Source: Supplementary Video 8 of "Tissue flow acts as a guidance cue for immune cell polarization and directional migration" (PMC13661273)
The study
The authors culture explants of the anterior ventral blood island from Xenopus laevis embryos on fibronectin and film embryonic myeloid (EM) cells, early immune cells, to ask what shapes and directs their migration.

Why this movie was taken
It compares EM cells in two settings. Left panel: native EM cells inside an explant that keeps its ectoderm. Right panel: free EM cells released from chopped explants and gently compressed under a glass coverslip on a 19-kPa fibronectin-coated polyacrylamide gel. Orange is GFP-tagged myosin light chain (MLC) in both panels; blue is the nucleus (probably H2B-mCherry). In the first frame, yellow arrowheads point to MLC signal and cyan arrowheads to nuclei. Airyscan confocal, 40x oil lens. Each panel has its own clock: left 0 to 780 s (about 15 s per frame), right 0 to 1040 s (about 20 s per frame). Scale bars 20 µm.

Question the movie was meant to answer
How are myosin light chain and the nucleus positioned in moving EM cells, and do these and cell shape differ between the two settings?

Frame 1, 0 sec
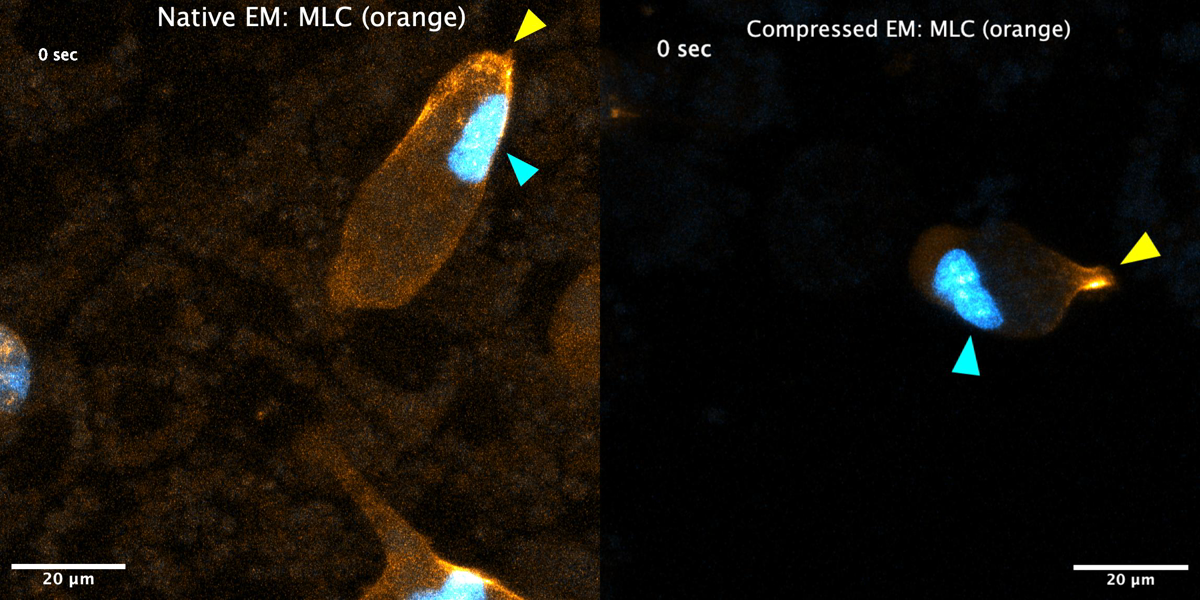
Embryonic myeloid cells are early frog immune cells that crawl through tissue as single cells, and they are being asked here where they place contractility and the nucleus when the surroundings change. Myosin light chain is a subunit of myosin II, the motor that pulls on cortical actin. In other fast amoeboid cells, myosin gathers at the rear, squeezes the cell body forward and retracts the tail, while the front stays myosin-poor; leukocytes of this kind usually carry the nucleus forward [PMC12307229]. MLC-GFP reports where myosin is, not how hard it pulls.

Both cells are already polarised. The native cell, wedged among dim explant cells, is a spindle over 50 µm long; MLC lines its cortex and is strongest around one end, with the nucleus lying in that same half, pressed against the side cortex. A second native cell has a long, MLC-poor process reaching away from its MLC-rich, nucleus-containing body. The compressed cell is shorter and rounder, its MLC focused into a narrow, tail-like tip, while its indented nucleus sits toward the opposite, MLC-poor end.

If the MLC-rich ends are rears, the native nucleus trails and the compressed nucleus leads, perhaps because confinement by tissue and by a flat coverslip differ. A single frame cannot show direction; movement must test this.

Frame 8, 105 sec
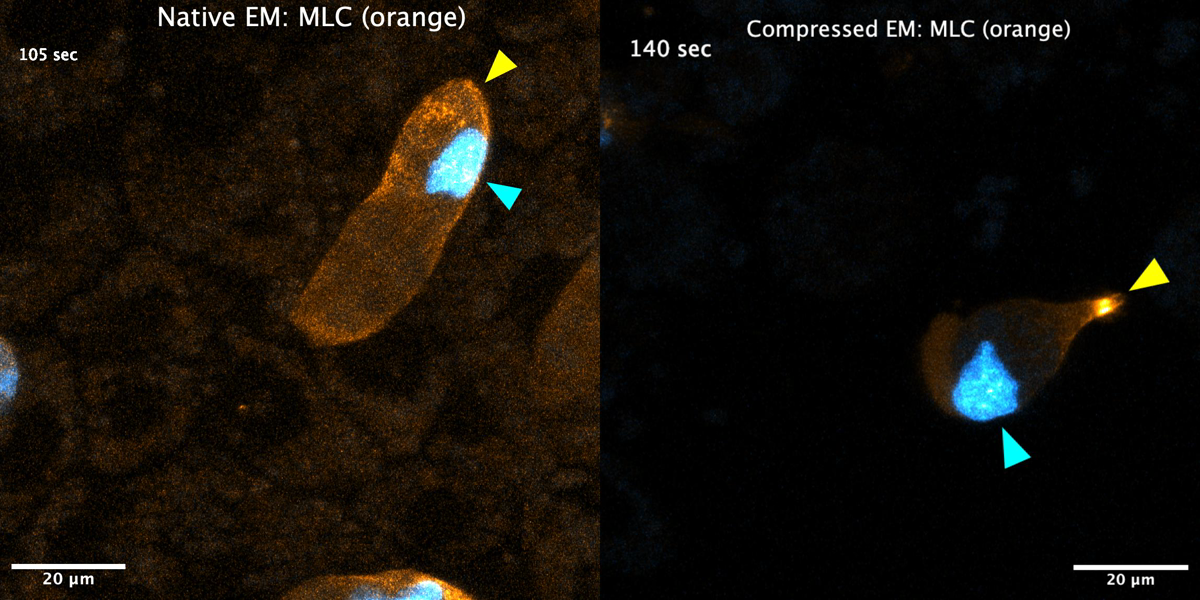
Movement now supports the native cell's MLC-rich end as its rear: over 105 s both ends shift about 7-8 µm in the same direction, of which only 1-2 µm is drift of the surrounding explant, with that end trailing. The nucleus travels along in the rear half. A waist forms just ahead of it, and rear MLC becomes patchier and less sharply cortical as the cell keeps advancing. The waist could be a cortical constriction or a tight gap between explant cells; MLC shows no clear ring there. The second native cell draws its long process in within about a minute, so the process was either a tail or an abandoned protrusion.

The compressed cell mostly pivots. Over 140 s its MLC-rich tail moves only a few micrometres, as if anchored, while the body and nucleus swing around it. A smooth, MLC-poor lobe, probably a bleb, bulges at successive sites on the opposite side. The nucleus stays beside it, deforming from elongated to roughly triangular. Polarity holds, but steering wanders.

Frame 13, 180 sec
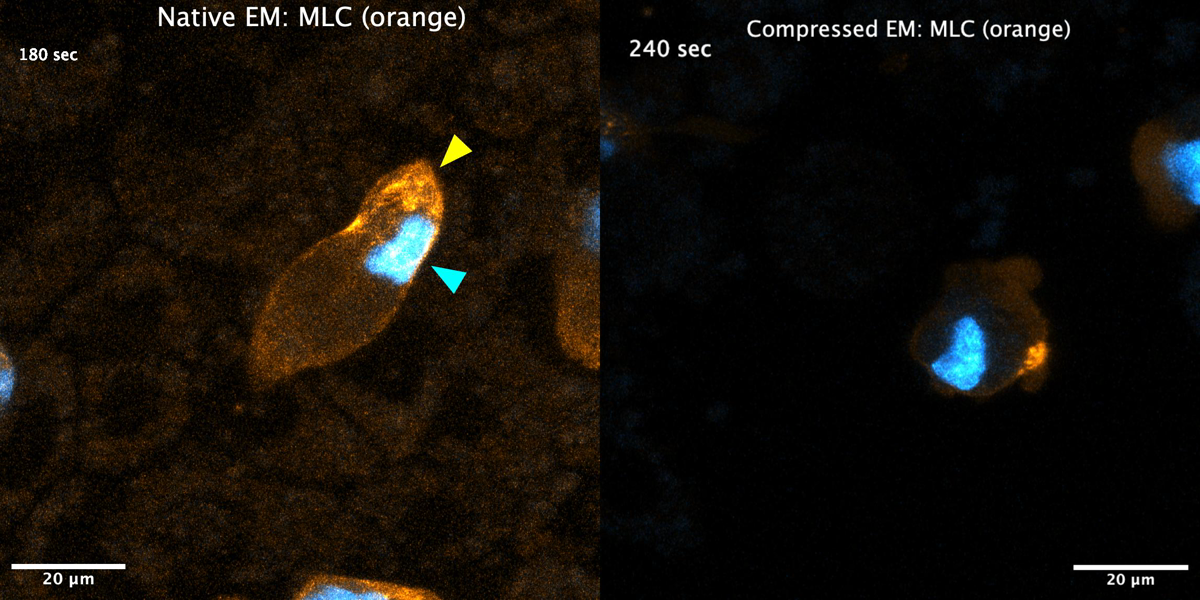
The native cell is now pulling in its rear. In 75 s its MLC-rich end advances about 15 µm while the front gains roughly 10 µm, so the cell shortens slightly, and MLC brightens into thick, fibrous patches behind the nucleus. This fits myosin-driven squeezing from behind, though MLC level is not force. The waist hardly moves over the last 30 s while the nucleus advances about 7 µm and pushes its leading end through, becoming notched. A nearly stationary waist favours a tight tissue gap or a local attachment. But MLC has now built up on one side of it, so local contraction probably contributes too.

The compressed cell loses its tail. After blebs, probably pressure-driven, appear at several sites, including the tail tip, the tail collapses within about 40 s and MLC condenses into a cortical cluster on a rounded body. The nucleus stays on the far side, yet the body barely advances, probably because grip or a single dominant front is lacking.

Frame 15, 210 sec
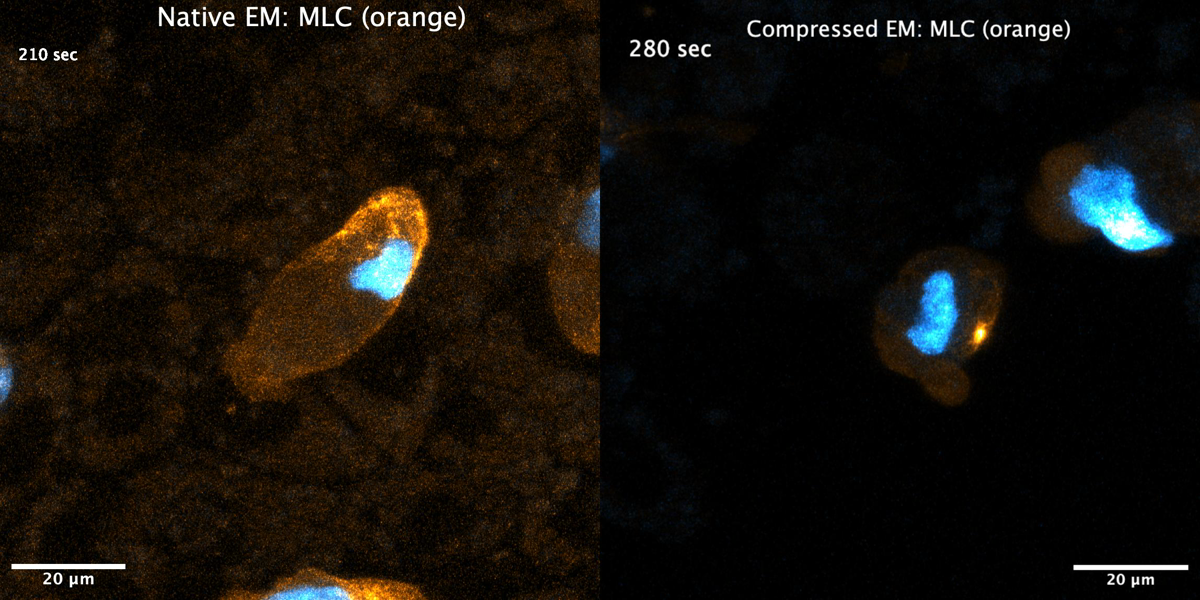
The native cell keeps crawling rear-first-squeezed: its MLC-rich end advances about 6 µm in 30 s, the nucleus about 5 µm and the front about 4 µm. As the rear catches up, the waist fades and the nucleus becomes more compact but stays notched. MLC patches spread into a rounded rear cap and along the cortex beside the nucleus. This loss of the waist suits either passage through a tissue gap or relaxation of local contraction.

The compressed cell now does move, about 8 µm in 40 s, away from its MLC cluster, while faint background specks stay put. Thus MLC again trails and the nucleus precedes it, although passive flow or pushing could contribute. Broad blebs smooth into the body, then a new round one bulges beside the MLC cluster, so blebbing still does not hold one front. MLC condenses further into a compact spot. A neighbouring compressed cell enters with its nucleus close behind an MLC-poor lobe, supporting a forward nucleus in this setting.

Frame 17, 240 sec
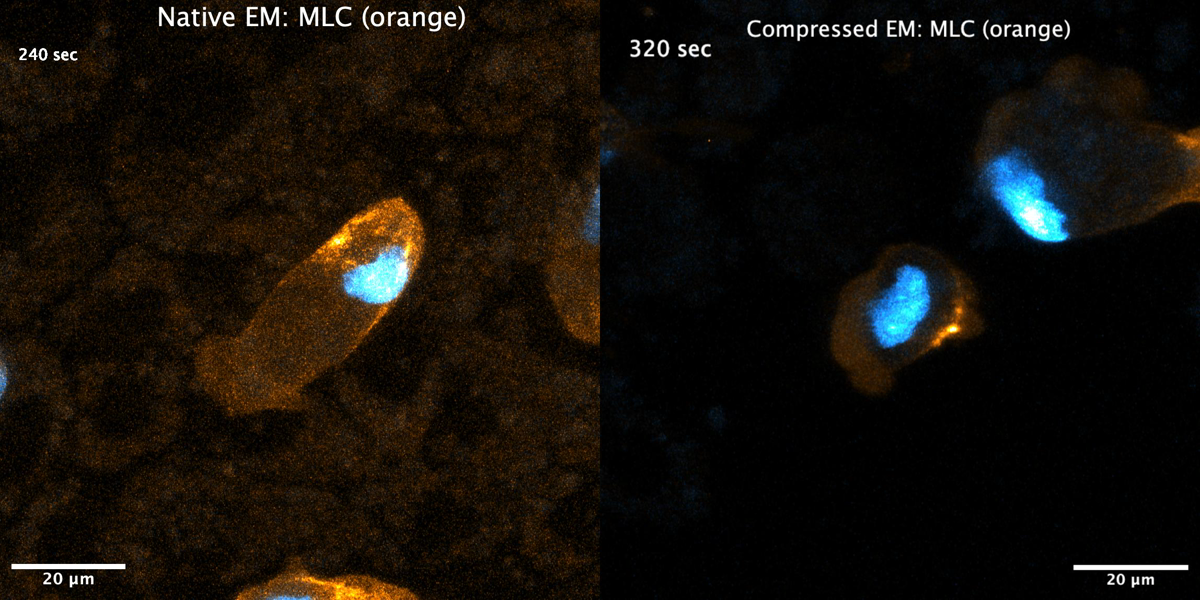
The compressed neighbour now gives the clearest support for a nucleus-first arrangement. It advances with its nucleus pressed against the leading side, while MLC lines a narrowing tail behind. Its nucleus travels about 15 µm in 40 s but its leading edge only about 8 µm, so the nucleus catches up with the front. Rear contraction probably drives cytoplasm and nucleus forward together, while MLC-poor blebs swell beside it.

The first compressed cell keeps moving, nucleus ahead of MLC, by about 6 µm. Its MLC spot spreads into a band at the rear, and a small MLC-poor bulge forms outside it. This looks like membrane lifting off a contractile cortex, though no membrane marker confirms that. The earlier bleb flattens as another appears further forward.

The native cell changes gait: its front gains about 5 µm and broadens while the rear and nucleus move only 1–2 µm, so it lengthens slightly. MLC stays behind and beside the nucleus, which rounds up.

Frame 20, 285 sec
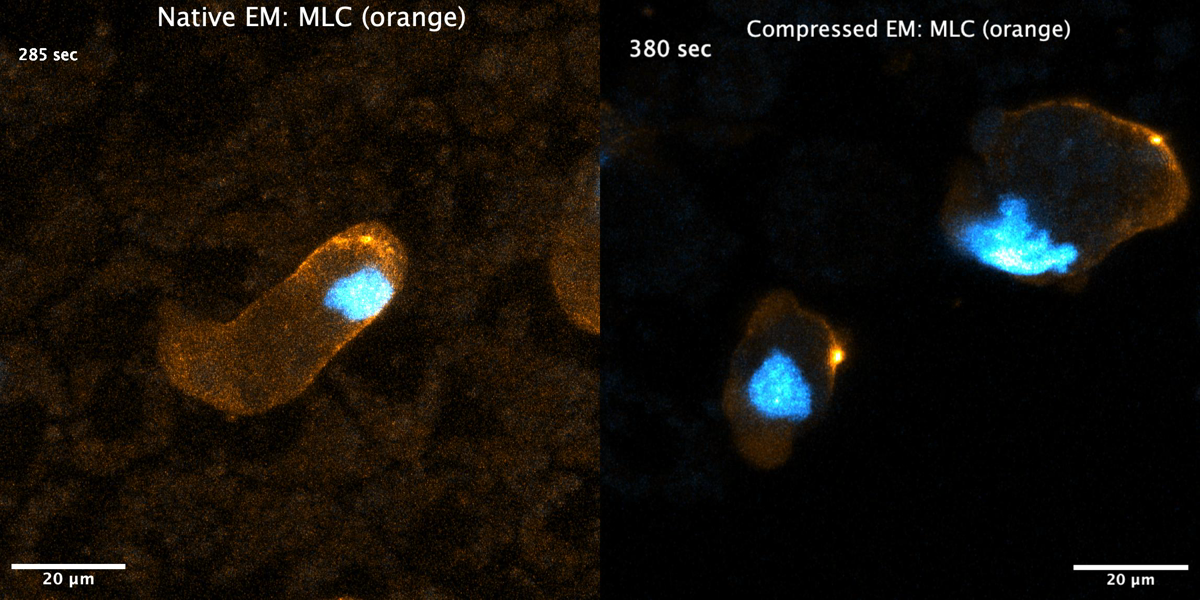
The first compressed cell has switched from wobbling in place to sustained travel: its nucleus moves about 25 µm in 60 s, with the MLC spot following about 22 µm. Background specks stay put and the neighbour moves less, so stage drift does not explain this, although flow or unseen contact could help. The small bulge outside the MLC band is reabsorbed as MLC condenses again, probably gathering contractile cortex. MLC-poor lobes keep swelling ahead, but by the end they sit at both ends and MLC lies on a flank, so direction may be changing.

The neighbour retracts its tail within about 40 s, with small blebs around the collapsing MLC-rich end. Its nucleus flattens against the leading side and becomes lobed, perhaps squeezed by forward cytoplasmic flow.

The native cell goes more slowly and smoothly: its front gains about 7 µm and broadens into a club, while the rear and nucleus follow by about 5 µm. The nucleus stays in the rear, as the MLC patches there thin into a finer cortical rim.

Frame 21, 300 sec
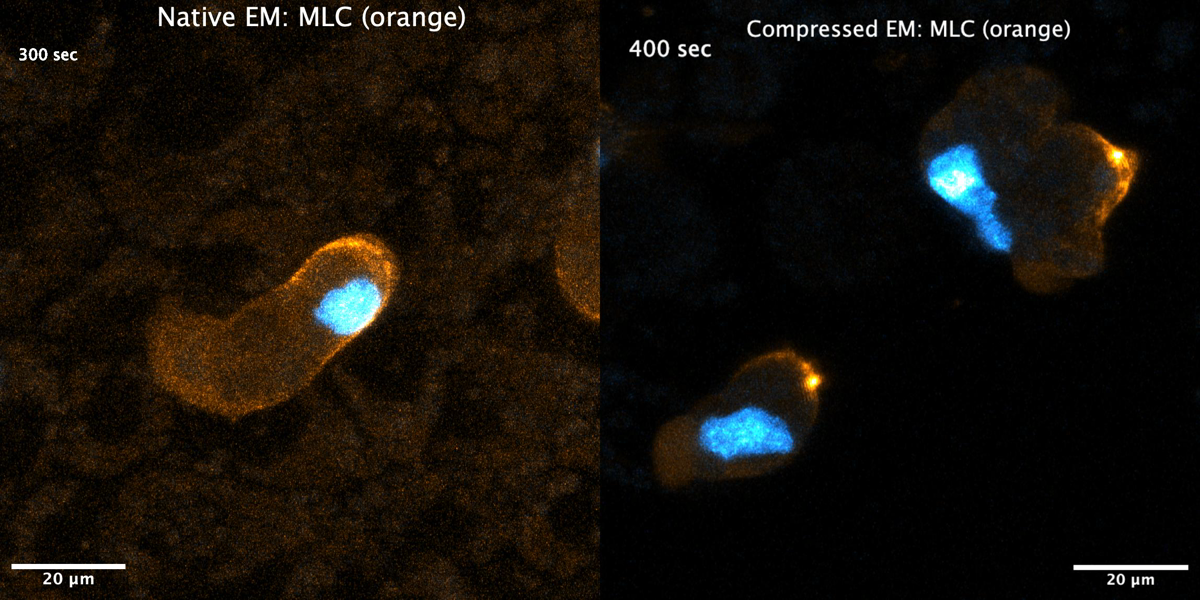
The compressed neighbour re-aims within 20 s. A broad, MLC-poor bleb balloons on a new side, and the nucleus shifts about 12 µm toward it, going from a wide lobed shape to a bulky head with a narrow trailing neck. MLC gathers into a brighter band on the opposite, indented cortex, while another bleb bulges near it. Probably cortical contraction drives cytoplasm and the soft nucleus toward whichever bleb dominates.

The first compressed cell settles its front. The lobe nearer the rear is absorbed, and one broad lobe swells ahead, with the nucleus stretched out behind its base. The nucleus advances about 10 µm and the MLC spot about 6 µm, so the direction change I suspected was brief: MLC is at the back again.

The native cell keeps one front, creeping only 2–3 µm. MLC smooths into a continuous rear cap and the nucleus stays just inside it, in clear contrast to the compressed cells.

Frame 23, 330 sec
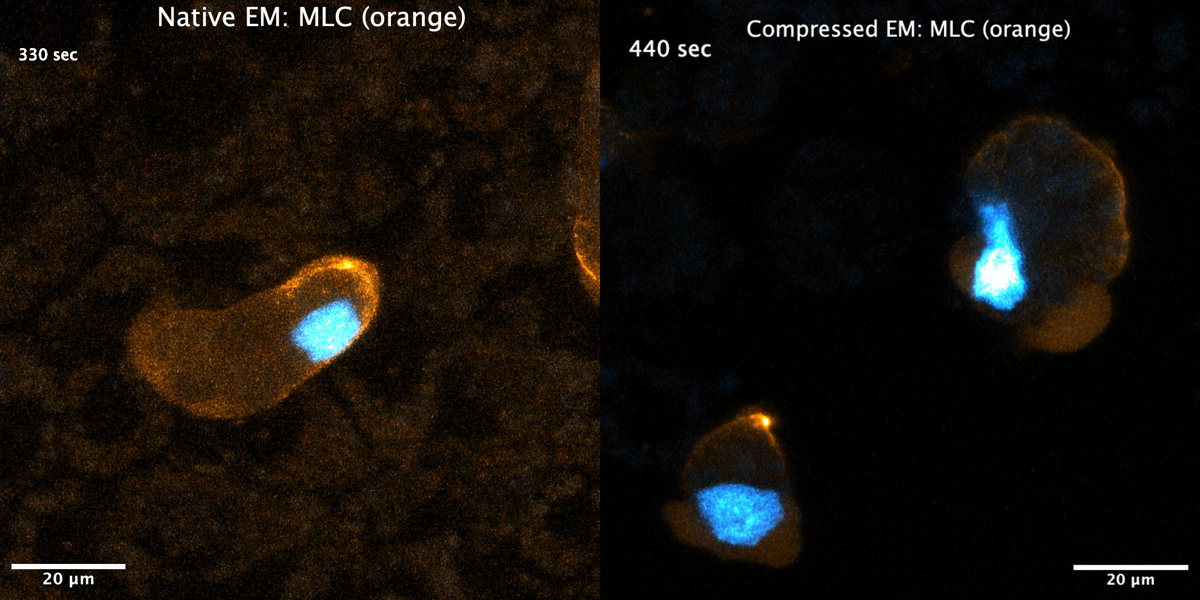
The compressed neighbour reverses its nucleus and loses its focused MLC rear. The nucleus's thin neck first reaches toward the bleb at the opposite end, then within 20 s the nuclear bulk lies at that end with a narrow neck behind. So the neck I called "trailing" became the leading part. Probably pressure-driven flow drew the soft nucleus through a narrow space, though rotation or tilting out of the optical plane could contribute. Meanwhile a bleb swells outside the MLC band, the band disperses, and MLC reappears as a thin rim along the rounded cortex, as if cortex had re-formed there.

The first compressed cell turns instead without losing polarity. A fresh MLC-poor lobe replaces its old front, and the nucleus moves about 14 µm toward it, becoming more compact. The MLC spot follows by about 11 µm at a tapering rear.

The native cell keeps its course: its front and rear advance about 3–4 µm, and MLC still caps the rear behind the nucleus.

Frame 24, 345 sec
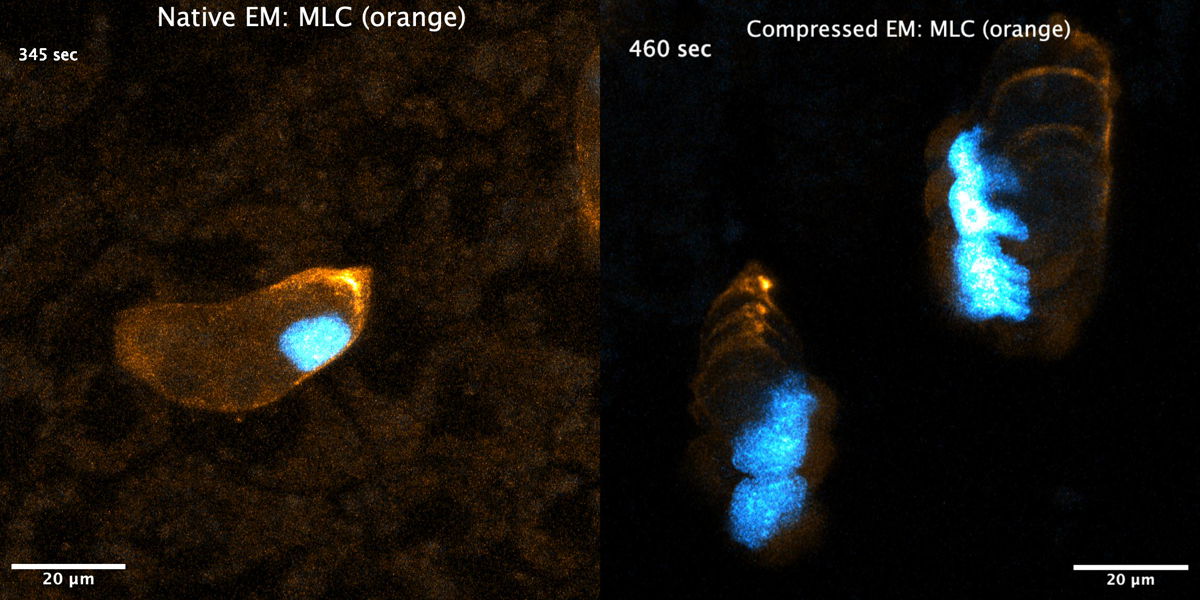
The native cell keeps its rear-driven crawl while reshaping its back. Its front gains about 2 µm and the rear follows by 1–2 µm. MLC, which had been a rounded cap, gathers into a brighter corner as the rear tapers to a point. The nucleus moves forward about 3 µm, just inside that MLC-rich end, and becomes rounder. Probably the cortex is contracting toward a spot that still holds to neighbouring cells, although a single 15 s step cannot separate such a holding point from simple squeezing of the rear. The nucleus-behind arrangement is unchanged.

The compressed cells should not be read at this moment. Both show stacked repeats of their MLC arcs and stepped, broken nuclear outlines along the same axis, which fits the field moving or jolting during the scan. The nuclei have therefore probably not fragmented, nor has the MLC spot split into a row. Their polarity and travel must be judged once the image settles.

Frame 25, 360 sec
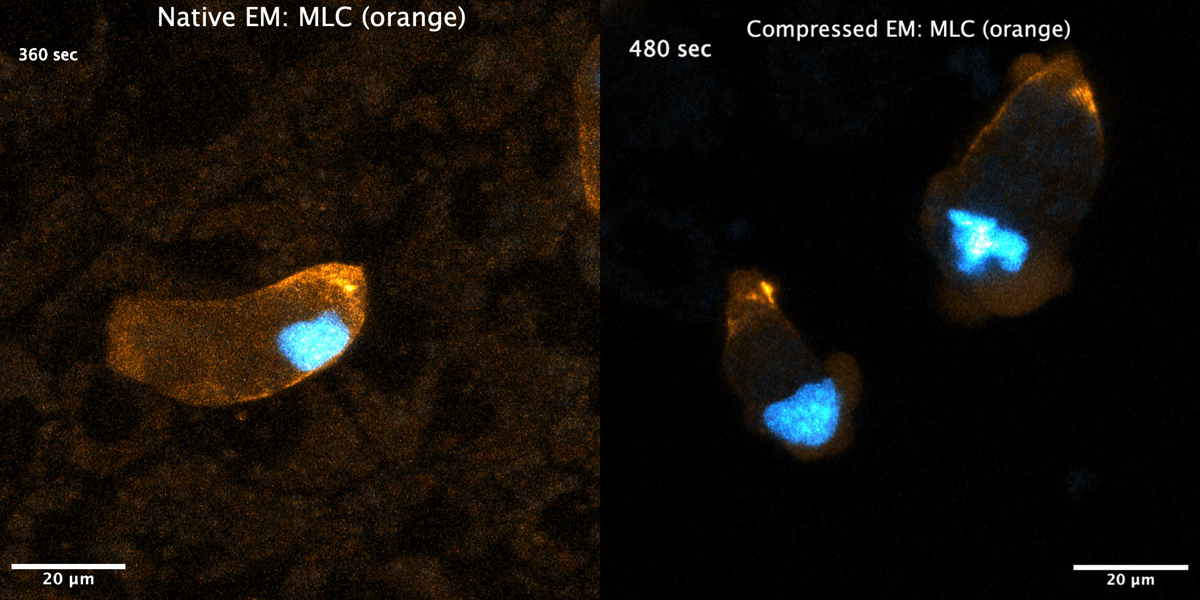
Both compressed cells again show their contractile and nuclear ends at opposite poles. With the image steady, each nucleus is a single body, confirming that the stacked outlines came from the jolt and not from fragmentation. Out-of-focus cells in the background give the size of the field shift, so travel since the last clear view, 40 s ago, can be estimated. The first cell has stretched: its nucleus gained roughly 12 µm but its MLC tip only about 3-4 µm, drawing out a long, tapered MLC-rich tail that probably still holds to its surroundings. The nucleus lies at the other end under a cap of MLC-poor blebs. A little cytoplasm also bulges outside the MLC cluster at the tail, probably where membrane has lifted off contracting cortex.

The neighbour has rebuilt a focused MLC pole and moved off nucleus-first, its nucleus gaining about 20-25 µm. The thin rim that formed when its band dispersed now concentrates in one corner, with small blebs beside it. Its lobed nucleus lies behind broad blebs at the far end. This suggests it lost polarity only briefly.

The native cell barely changes: its front gains about 1 µm and becomes blunter, the rear follows, and the nucleus stays just inside the MLC-rich end.

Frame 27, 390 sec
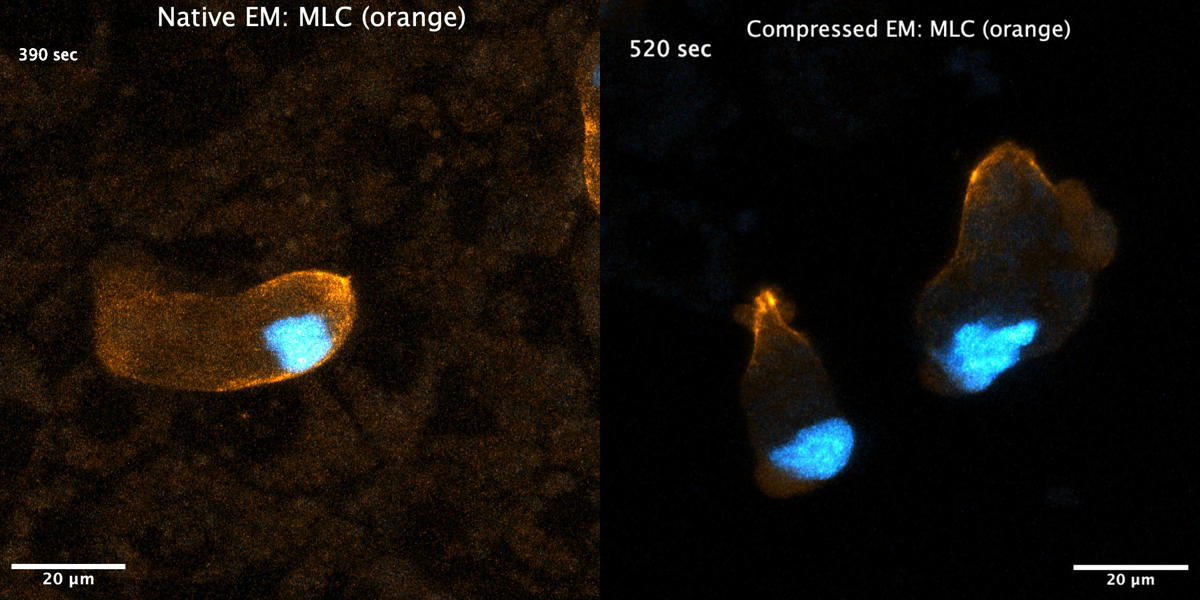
Both compressed cells keep translating nucleus-first. The neighbour surges: its nucleus advances about 19 µm in 40 s, mostly in the first 20 s, its MLC-rich rear about 15 µm and its front about 12 µm. A nearby speck shifts only about 3 µm, so drift explains little of this. The rear blebs are absorbed as its MLC corner spreads into a smooth cap, probably re-forming cortex. An MLC-poor bleb then swells on a flank as the surge slows, perhaps diverting pressure from the front; the nucleus stays lobed against the leading side.

The first cell goes on stretching. Its nucleus and front move about 6–7 µm but its tail only about 3 µm, little more than the speck, suggesting attachment there. MLC strands converge on the narrowing tip, with small blebs beside it.

The native cell advances 2–3 µm without marked blebbing. Its front broadens sideways, and the bright rear patch thins into a rim with the nucleus still just inside.

